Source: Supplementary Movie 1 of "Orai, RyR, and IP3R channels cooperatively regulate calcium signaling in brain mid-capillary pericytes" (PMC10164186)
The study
The authors image pericytes, cells that sit on the walls of small blood vessels, in acute cortical brain slices from PDGFRβ-Cre; GCaMP6f mice. They use drugs and changes in bath ions to ask which pathways control calcium in these cells.

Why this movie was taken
It accompanies the basic description of calcium imaging and its analysis. It shows one mid-capillary pericyte, of the thin-strand type, expressing the calcium sensor GCaMP6f (grey, brighter when calcium rises). Left: the GCaMP6f recording. Right: the same recording with colour-coded patches marking events detected by AQuA, event-detection software first developed for astrocytes; the colours are added by the software and are not a second dye. Confocal imaging at 2 frames per second, 100 frames, about 50 s; clock in seconds at lower left. Scale bar 10 µm. No drug is mentioned for this movie, but the exact bath solution is not stated.

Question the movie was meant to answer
Does calcium in this pericyte change during the recording, where and for how long, and how do the software's detections compare with the raw signal?

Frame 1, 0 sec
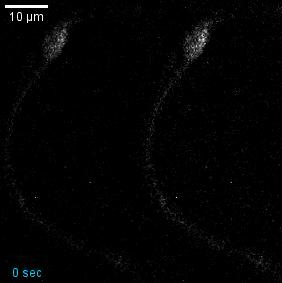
A mid-capillary pericyte sits on the wall of an unlabelled capillary. Its ovoid cell body, roughly 9 µm long, sends a thin strand along what is presumably the vessel's curve, traceable for some 60 µm, while a fainter process leaves the opposite pole and is lost in noise within a few micrometres. From other work, calcium in such cells can enter through voltage-gated, store-operated and TRP-type channels or be released from the endoplasmic reticulum through IP3 receptors, whereas ryanodine receptors are scarcely expressed [PMC7775489]. Pumps return calcium to the store or expel it. Capillary pericytes keep signalling spontaneously in brain slices, often in microdomains along their processes [PMC8294852]. With no drug mentioned, the recording probes whether this cell does so, and whether AQuA finds the same signals.

At the start the cell looks quiet: GCaMP6f is dim and grainy along the strand, with no distinct hot spot, and AQuA marks no event. The soma outshines the strand, but this probably reflects its greater thickness and sensor content as much as its calcium, since GCaMP6f brightness is not calibrated. Slightly stronger patches in the far strand may simply be where it is thicker or better in focus. One frame cannot establish the resting level; only changes over time can reveal signalling.

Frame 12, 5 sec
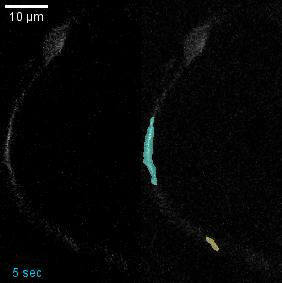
The pericyte is now generating brief calcium rises confined to parts of its thin strand, with no drug mentioned. At 2 s, GCaMP6f brightens over about 6 µm of mid-strand; half a second later the rise is longer, about 11 µm, and has shifted some 7 µm toward the soma, before fading by 3-4 s. At 5 s the same region fires again over about 9 µm and then some 15 µm, this time growing away from the soma, while a fainter spot of about 3-4 µm lights up farther along. AQuA marks all of these, and the raw signal supports the mid-strand events best, at three to five times their usual level. AQuA also marked part of the soma at 1 s, but the raw change there is hard to separate from noise.

The soma does not brighten with the strand in either rise, and the stretch between the two active sites at 5 s stays dim. This favours separate local sources over a cell-wide wave, with short-range spread in either direction. Clusters of IP3 receptors or calcium channels could produce such signals, with the strand's tiny volume magnifying a small flux and pumps clearing it.

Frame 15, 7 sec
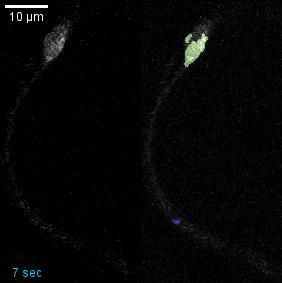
The pericyte's calcium activity now moves from strand to soma, as one rise ends and another begins. The mid-strand rise collapses in about a second: GCaMP6f has dimmed markedly by the first half of second 6 and is near its starting level half a second later, so pumps and diffusion probably clear this thin process quickly. At 7 s the soma brightens, most strongly at its strand-side pole and along one flank, and AQuA marks most of that part. This somatic rise is much clearer than the one flagged at 1 s.

The strand between the two sites stays dim, so a travelling wave is unlikely, though a very fast one could slip between frames. The soma may have its own release or entry sites; its less bright centre could be the nucleus. A focus shift is possible but would not easily explain such patchy brightening. AQuA's roughly 2 µm detections, one beside the soma at 6 s, perhaps on a fine side process, and one in the far strand at 7 s, have only weak raw support.

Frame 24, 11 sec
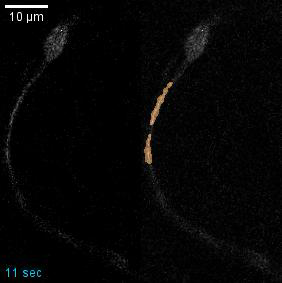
The pericyte keeps generating brief local calcium rises, and here they seem to spread short distances. By 8 s the soma has dimmed while roughly 6 µm of strand at its base brightens. AQuA's matching colour suggests a single event, so a short wave from soma into strand is plausible, more so than my last note allowed. Half a second later the base is dim again and about 6 µm of far strand flashes to nearly three times its usual level, probably from its own source, before a quiet moment at 9 s.

At 10 s one flank of the soma and about 8 µm of near strand rise together, with a dimmer stretch between. Within half a second the active region runs unbroken from that flank into the first 7 µm of strand, filling the gap as the outer patch fades. Recruitment of neighbouring IP3 receptors could link them, though a shared trigger remains possible. By 11 s the soma is back to its usual level and the strand dips, then GCaMP6f rises over some 20 µm of strand, split by a short gap. The raw signal supports these larger events; the detections of about 2 µm or less remain doubtful.

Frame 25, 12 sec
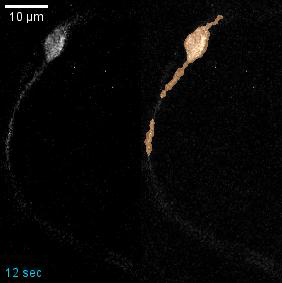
The pericyte's calcium rise now takes in the cell body, in the broadest event so far. At 11 s GCaMP6f was raised along the strand while the soma stayed dim. By 12 s the whole soma has brightened, most strongly at its strand-side pole and along one flank, together with about 10 µm of adjoining strand and, more faintly, the stub at the opposite pole. Mid-strand remains active over about 8 µm, but the stretch between has fallen below AQuA's threshold.

The order suggests spread from strand to soma, perhaps a regenerative wave in which released calcium triggers neighbouring IP3 receptors. That would cover nearly 20 µm within about a second, too fast for calcium diffusion alone. Depolarisation opening calcium channels across the cell body is an alternative. This weakens my early case for purely separate sources.

AQuA's shared colour suggests one event, and the raw soma signal supports it strongly. The far strand dims slightly, so a small focus shift may contribute.

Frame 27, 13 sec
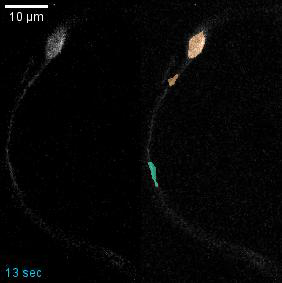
The pericyte's broad calcium rise is now receding, faster in its thin parts than in the soma. By the second half of second 12, mid-strand has fallen below AQuA's threshold, while the soma, the near strand and a fine side process about 8 µm long stay active. By 13 s GCaMP6f has dimmed in that process and along most of the near strand, leaving a patch of about 3 µm and a soma that is fainter but still raised. The soma's slower decline fits its smaller membrane area per volume, so pumps need longer to clear it, though continued release could also sustain it.

The side process joins the near strand, supporting my guess about the detection beside the soma at 6 s. It remains faintly visible at 13 s while the soma looks narrower, so a focus shift may add to these changes.

AQuA marks a separate event over about 6 µm beyond mid-strand; the raw strand there looks sharper as well as brighter, so a local calcium rise is plausible but not secure.

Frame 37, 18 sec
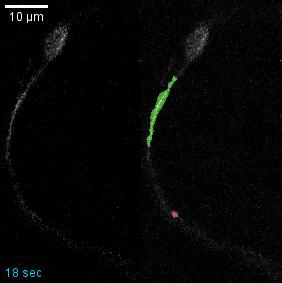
The pericyte ends its broad somatic rise and returns to signalling in separate places. Late in second 13 the soma is back to its usual level while near strand brightens again over about 10 µm for half a second, so the thin process outlasts the cell body after all. The event beyond mid-strand grows to about 9 µm with raw support before vanishing by the next sample, so it now seems secure.

At 15 s the soma rises again by about 40%, together with about 7 µm of far strand some 60 µm away, the patch that flashed at 8 s. Both fade in half a second; the strand between stays dim, so chance is as likely as a shared trigger. From 15 to 17 s a mid-strand rise shifts away from the soma and widens to about 10 µm, perhaps as release recruits neighbouring IP3 receptors. Meanwhile the side process brightens more than threefold at 16 s, suggesting its own source.

In second 17 about 10 µm of near strand fires right beside the soma, and by 18 s the rise covers roughly 17 µm farther out. Outward spread is therefore plausible, possibly starting from the side process that AQuA links to it. The soma stays unmarked, so this strand activity does not recruit it.

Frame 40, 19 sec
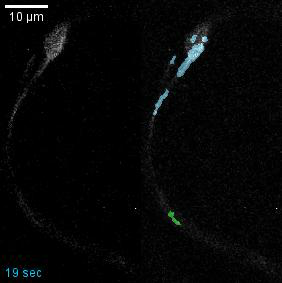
The pericyte clears its strand rise and then, within a second, starts a new rise that reaches the soma. Half a second after the 17 µm rise, GCaMP6f in near and mid-strand has dropped and AQuA marks nothing there. At 19 s the side process brightens alone over about 4 µm. By the next sample it is fading, while the strand-side half of the soma and the adjoining strand brighten together over nearly 10 µm, along with about 6 µm of strand farther on.

AQuA groups these as one event, and the side process has again led a larger rise, as at 16-18 s, so it may be an initiation site. But its base and a short stretch of strand stay dim, and all the new sites appear within half a second. A shared trigger such as depolarisation, or coincidence, therefore competes with a travelling wave. The raw soma rise is convincing, though a focus shift may sharpen it; the roughly 4 µm far-strand detection has weak support.

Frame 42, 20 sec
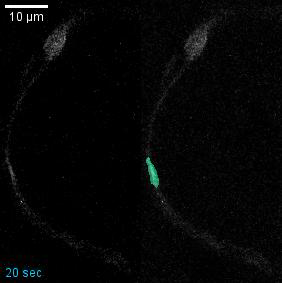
The pericyte's somatic rise ends while its strand fires again at a more distant site. As 20 s begins, one flank of the soma is still active, and the short near-strand stretch that was dim half a second earlier has brightened over about 6 µm, while the active patch just beyond it has faded. Filling that gap makes short-range spread between neighbouring release sites more plausible than I suggested, though its direction is unclear.

In the same sample the process beyond the soma's opposite pole lights up over about 10 µm, to three or four times its usual level. This is its clearest rise so far, separated from the active soma flank by a dimmer stretch, so this process too can signal on its own. The far-strand patch that flashed at 8 and 15 s also brightens over about 3 µm, with modest support.

By the next sample, GCaMP6f in the opposite process, soma and near strand has dropped below AQuA's threshold, and about 7 µm of strand beyond mid-strand brightens clearly in the raw signal. The strand leading to it stays dim, so this rise probably has its own source.

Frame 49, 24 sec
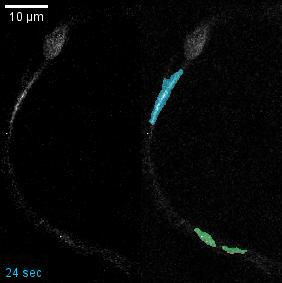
The pericyte lets one strand rise die out and, after a pause, activates most of its strand, then fires strongly near the soma. The rise beyond mid-strand lengthens to about 10 µm at 21 s, its outer end moving some 5 µm away from the soma, then vanishes within half a second. At 22 s GCaMP6f brightens in two mid-strand stretches of about 6-8 µm. Half a second later the rise runs almost unbroken along some 32 µm, from beside the soma to beyond mid-strand, at roughly two to three times the usual level. Growth of nearly 20 µm in that time is too fast for calcium diffusion; a regenerative wave or near-synchronous entry is plausible.

By 23 s this breaks into shorter, weaker patches, with one flank of the soma briefly joining. About 14 µm of near strand then brightens strongly at 24 s. AQuA links these steps into one event, but the raw signal dips first, so the last peak may be a fresh release. The side process does not visibly lead; only its base joins in at 24 s.

Two far-strand stretches of about 6 µm rise nearly threefold at 24 s, with strong raw support and dim strand separating them from the near rise, so they probably have their own source.

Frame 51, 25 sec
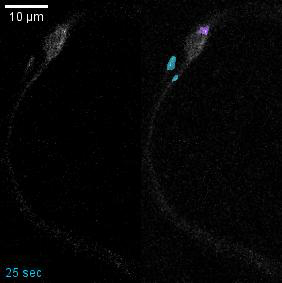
The pericyte clears its near-strand rise and leaves only small, scattered signals, the clearest in the side process. Within half a second of the 24 s peak, GCaMP6f along the 14 µm active stretch drops to two remnants of 2-3 µm, and the far-strand detections end, consistent with rapid pumping in thin processes. By 25 s the side process brightens over about 3 µm, to nearly three times its usual level, with a smaller patch near its base.

AQuA joins these to the fading strand event. Here the side process follows the strand, whereas at 16-19 s it led, so calcium release may spread through the branch in either direction, or this may be a new local release.

AQuA also starts a separate event of about 2.5 µm at the soma's opposite pole. The raw signal is slightly brighter there, giving it modest support.

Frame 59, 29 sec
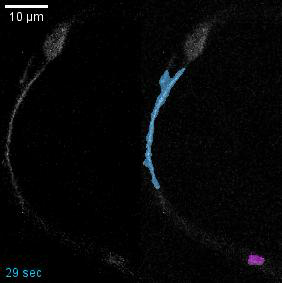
The pericyte fires in its soma, then alternates between soma and strand before building a second long strand rise. Late in second 25 the side process is still active and the opposite-pole event lengthens; by 26 s nearly the whole soma brightens by about 50% while near and mid-strand stay unmarked. Half a second later the soma is back to its usual level and about 15 µm of near and mid-strand is active with the side process. At 27 s most of the soma rises again with patches of strand, then fades to small remnants while 7-10 µm of near strand persists. About 13 µm of mid-strand joins at 28 s and drops out again. By 29 s the rise fills about 30 µm of strand and the base of the side process, but not the soma, matching the long rise at 22 s.

Gaining some 20 µm within half a second suggests a fast regenerative wave or near-synchronous calcium entry. TRP-type entry is a candidate: in other slice work an L-type blocker left process signals unchanged, while a blocker used against TRPC channels cut them more than threefold [PMC8294852]. Shared entry could spare the soma, since a thin strand has more membrane per volume. The far-strand rise of about 4 µm is clear and separated by dim strand, so its source is probably local.

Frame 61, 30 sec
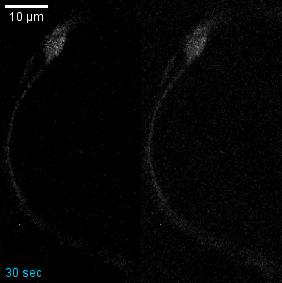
The pericyte shuts down its second long strand rise within about a second and returns to a quiet state. Half a second after the 30 µm peak, GCaMP6f has lost about 70% of its rise along the strand. AQuA keeps only four remnants of about 2-3 µm scattered over some 20 µm, and by 30 s it marks none and the strand is back to its usual level.

The whole length dims together, with no retreating front, so calcium is probably removed locally by pumps and exchangers along the membrane and store. Diffusion out of so long a stretch would take several seconds. Channels feeding the rise must also have largely closed, and GCaMP6f's own decay may hide an even faster fall. The remnants could be lingering entry or release sites, but the raw strand looks only slightly uneven, so AQuA's threshold may exaggerate the patchiness.

The far-strand rise ends over the same half second, a weak hint of shared control. The soma stays close to its usual brightness and unmarked.

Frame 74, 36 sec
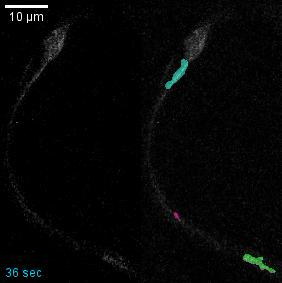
The pericyte now fires its soma three times, with strand rises between, while its far strand keeps flashing at the same place. In seconds 30-31 GCaMP6f rises across much of the soma and about 3-5 µm of strand at its base; by 32 s it is below threshold. About 8-10 µm of near strand fires late in second 32 and is still active at 33 s as part of the soma brightens across a dim stretch. Half a second later the strand has faded and most of the soma, its base and the start of the opposite process rise together, the soma by over 60%. Apart from the broad event at 12 s, this is its strongest rise so far. After a quiet sample in second 35 the soma rises by about 40% at 36 s. By the next sample it is back to rest and about 8 µm of near strand is active right up to it, so spread from soma into strand is plausible.

The far strand is marked at 32, 34 and 36 s, growing from about 4 to 8 µm, at the patch that flashed at 8, 15, 20 and 29 s. Local release, store refilling and IP3-receptor recovery could produce such repeats. At 32 s the rest of the cell was unmarked, which weakens my hint of shared control.

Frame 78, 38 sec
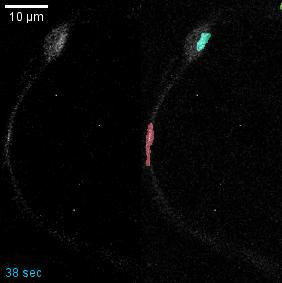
The pericyte sends a pulse of calcium along its strand away from the soma, falls quiet, then fires again at two well-separated places. The near-strand rise leaves the soma's base by 37 s and reappears about 10 µm farther along, over a similar length, as the stretch behind it dims. AQuA follows it as one event and the raw signal agrees. At roughly 20 µm per second it is too fast for diffusion alone, so release passed between neighbouring IP3 receptors, with quick clearance behind, is plausible, though two samples cannot exclude adjacent sites firing in turn.

The far-strand rise persists to 37 s, and both drop below threshold in the next half second, possibly by coincidence. About a second of quiet follows. By the later 38 s sample, one flank of the soma, often active before, and about 10 µm of mid-strand brighten together across dim strand. The mid-strand site overlaps the pulse's outer end, so this membrane or store had recovered within about 1.5 s. A shared trigger or chance could explain the pairing.

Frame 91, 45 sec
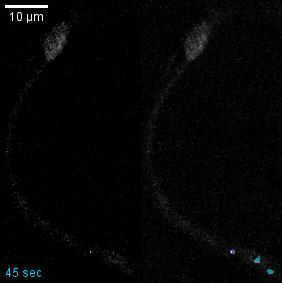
The pericyte now favours rises in its soma and side process before its strand fires again. The mid-strand rise is gone by 39 s, while over half of the soma is marked and activity then shifts to the pole away from the strand. A smaller patch follows at 40 s. At 41 s the side process brightens alone over about 4 µm, to about twice its usual level, and fades without a strand rise, so its activity need not spread. In second 42 a patch on the soma's flank grows until most of the soma is marked and about 30% brighter.

At 43 s about 3 µm of near strand and 6-7 µm of mid-strand brighten. Half a second later the mid-strand site has faded and the near-strand rise has grown to about 10 µm; by 44 s it has moved outward to the next 9 µm, with a spot in the side process. This step of roughly 10 µm, with dimming behind, resembles the pulse at 36-37 s and favours spread away from the soma, here without a lead from the side process.

By 45 s this has cleared, and the far strand brightens again, supporting a repeating source there. One small detection coincides with a single bright pixel, so it is probably noise.

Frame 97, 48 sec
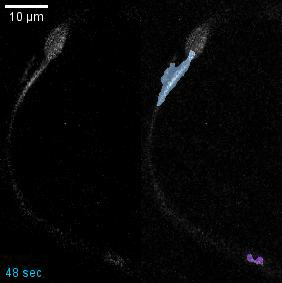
The pericyte runs through most of its sites in turn, ending with a strong rise in near strand. Late in second 45, GCaMP6f brightens over about 7 µm of mid-strand and 2-3 µm of side process. By 46 s the mid-strand rise lengthens to about 12 µm, mainly away from the soma, as short-range recruitment would predict. Half a second later it has cleared and the whole soma fires, fading by 47 s. The intervening strand was never marked, so the soma probably has its own release or entry, though a faint link could be missed.

A patch of about 5 µm beyond mid-strand then persists for two samples. Meanwhile a 2-3 µm spot at the soma's base precedes about 15 µm of near strand and side process at 48 s. The spot may have started this rise; the side process joins rather than leads.

The soma stays unmarked, again showing that strand activity need not recruit it. Far-strand detections recur, supporting a repeating source. The sharper near strand suggests focus may contribute.

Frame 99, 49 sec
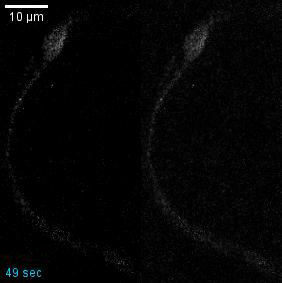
The pericyte switches off its near-strand rise and ends this stretch of recording quiet by AQuA's measure. Half a second after the peak at 48 s, GCaMP6f has fallen along the whole 15 µm of near strand and in the side process, leaving one marked spot of about 1 µm in the outer part of the active stretch. By 49 s nothing is marked. As after the 30 µm rise, the length dims together, which fits closure of the calcium source and local removal by pumps better than a retreating wave. The strand also looks less sharp, so a focus shift may exaggerate the fall.

The soma stays unmarked, so this rise shows no sign of spreading into it. The far-strand detection ends as well, but faint raw signal persists there, so AQuA's cut-off does not prove that calcium returned to rest. So far, the pericyte has signalled mostly in local bursts lasting about a second or less, with the soma firing about a dozen times, usually without the whole strand, though these frames alone cannot identify the calcium source.

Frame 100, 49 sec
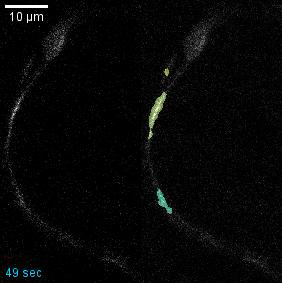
The pericyte fires its strand again within half a second of the quiet sample, at two separate sites. GCaMP6f rises over about 11 µm where near strand meets mid-strand, brightest at its middle, and over 6-7 µm beyond mid-strand. The 12 µm or so between them stays below threshold, and AQuA scores two events, so local sources fit better than one wave, though a shared trigger cannot be excluded.

The first site appears to overlap the outer part of the stretch that peaked at 48 s, so its release or entry machinery probably recovered in about 1.5 s. A small bright spot persisted there in the previous sample and may mark a residual source, but noise is possible. AQuA adds about 2 µm of side process to this event, joining rather than visibly leading.

The soma stays unmarked. This last image is brighter and grainier than the others, in the empty background and all along the thin processes, so the clearer side process and far strand are not evidence of calcium or focus changes. The first site rises well above this general lift; the second only slightly, so its raw support is weak.

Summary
The pericyte signals through brief calcium rises, most confined to parts of its processes or to its soma. Calcium probably enters or is released at local sites, sometimes recruits neighbouring ones, and is cleared within about a second by pumps and exchangers; the movie does not identify these molecules. In other slice work a blocker used against TRPC channels cut such signals more than threefold, while an L-type blocker spared those in processes [PMC8294852].

The cell looked quiet at 0 s. Mid-strand fired at 2 and 5 s, and the soma at 7 and 10 s. At 11-13 s a strand rise was followed by the broadest event, which doubled GCaMP6f brightness across the soma; near strand stayed active slightly longer. The soma fired about a dozen times in all, including 15, 20, 26, 27, 31, 33, 36, 42 and 46 s. Some 30 µm of strand was active at 22 s and again at 29 s, the soma unmarked both times. Rises moved outward along the strand at 17-18, 36-37 and 43-44 s. Near strand peaked at 48 s, and after a quiet sample two strand sites were active at the end.

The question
The movie answers much of it. Calcium almost certainly changes: raw GCaMP6f rises and falls repeatedly in strand, side process, soma and the opposite process. Parts of the cell rise largely independently, with soma and strand only weakly correlated (r about 0.2 or less) and almost no sideways drift, so a shared focus or brightness change cannot explain most events. Most rises last about a second or less at one place, although linked sequences last several seconds; two samples per second limit finer timing.

AQuA agrees well with the raw signal within about 40 µm of the soma, where it marked 70 of 73 clear local peaks. Farther out it marked 29 of 45, so small far-strand detections and misses are less certain. Its edges depend on a threshold, and its grouping does not prove spread. One cell, without a calcium-independent reference, cannot show typical rates or calcium sources.

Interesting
1. Strand rises often spare the soma (22, 24, 29, 48 s), and the soma often fires with the strand quiet (15, 26, 42 s). They may be semi-independent compartments with their own entry or release sites, linked only at times: strand before soma at 12 s, soma before near strand at 7-8 and 36 s. Confidence is moderate to high for the pattern, low for the mechanism. Faster imaging with local calcium or IP3 uncaging, with and without channel or IP3-receptor block, would test it.

2. The side process brightened before larger strand rises around 16-18, 19 and 25-26 s, but joined or followed at other times and fired alone at 41 s. It may be one of several initiation sites. Confidence is low, given few events. Event-timing statistics across cells and laser ablation of the process would test it.

3. One far-strand patch, about 60 µm from the soma, flashed about ten times (including 8, 15, 20, 29, 32, 36, 44 and 48 s), mostly out of step with the rest of the cell. It may be a repeating local source, or the tip of a neighbouring pericyte. Confidence is high for the repeats, low for either explanation. Filling this cell with a dye and imaging the patch alongside its neighbour would separate them.

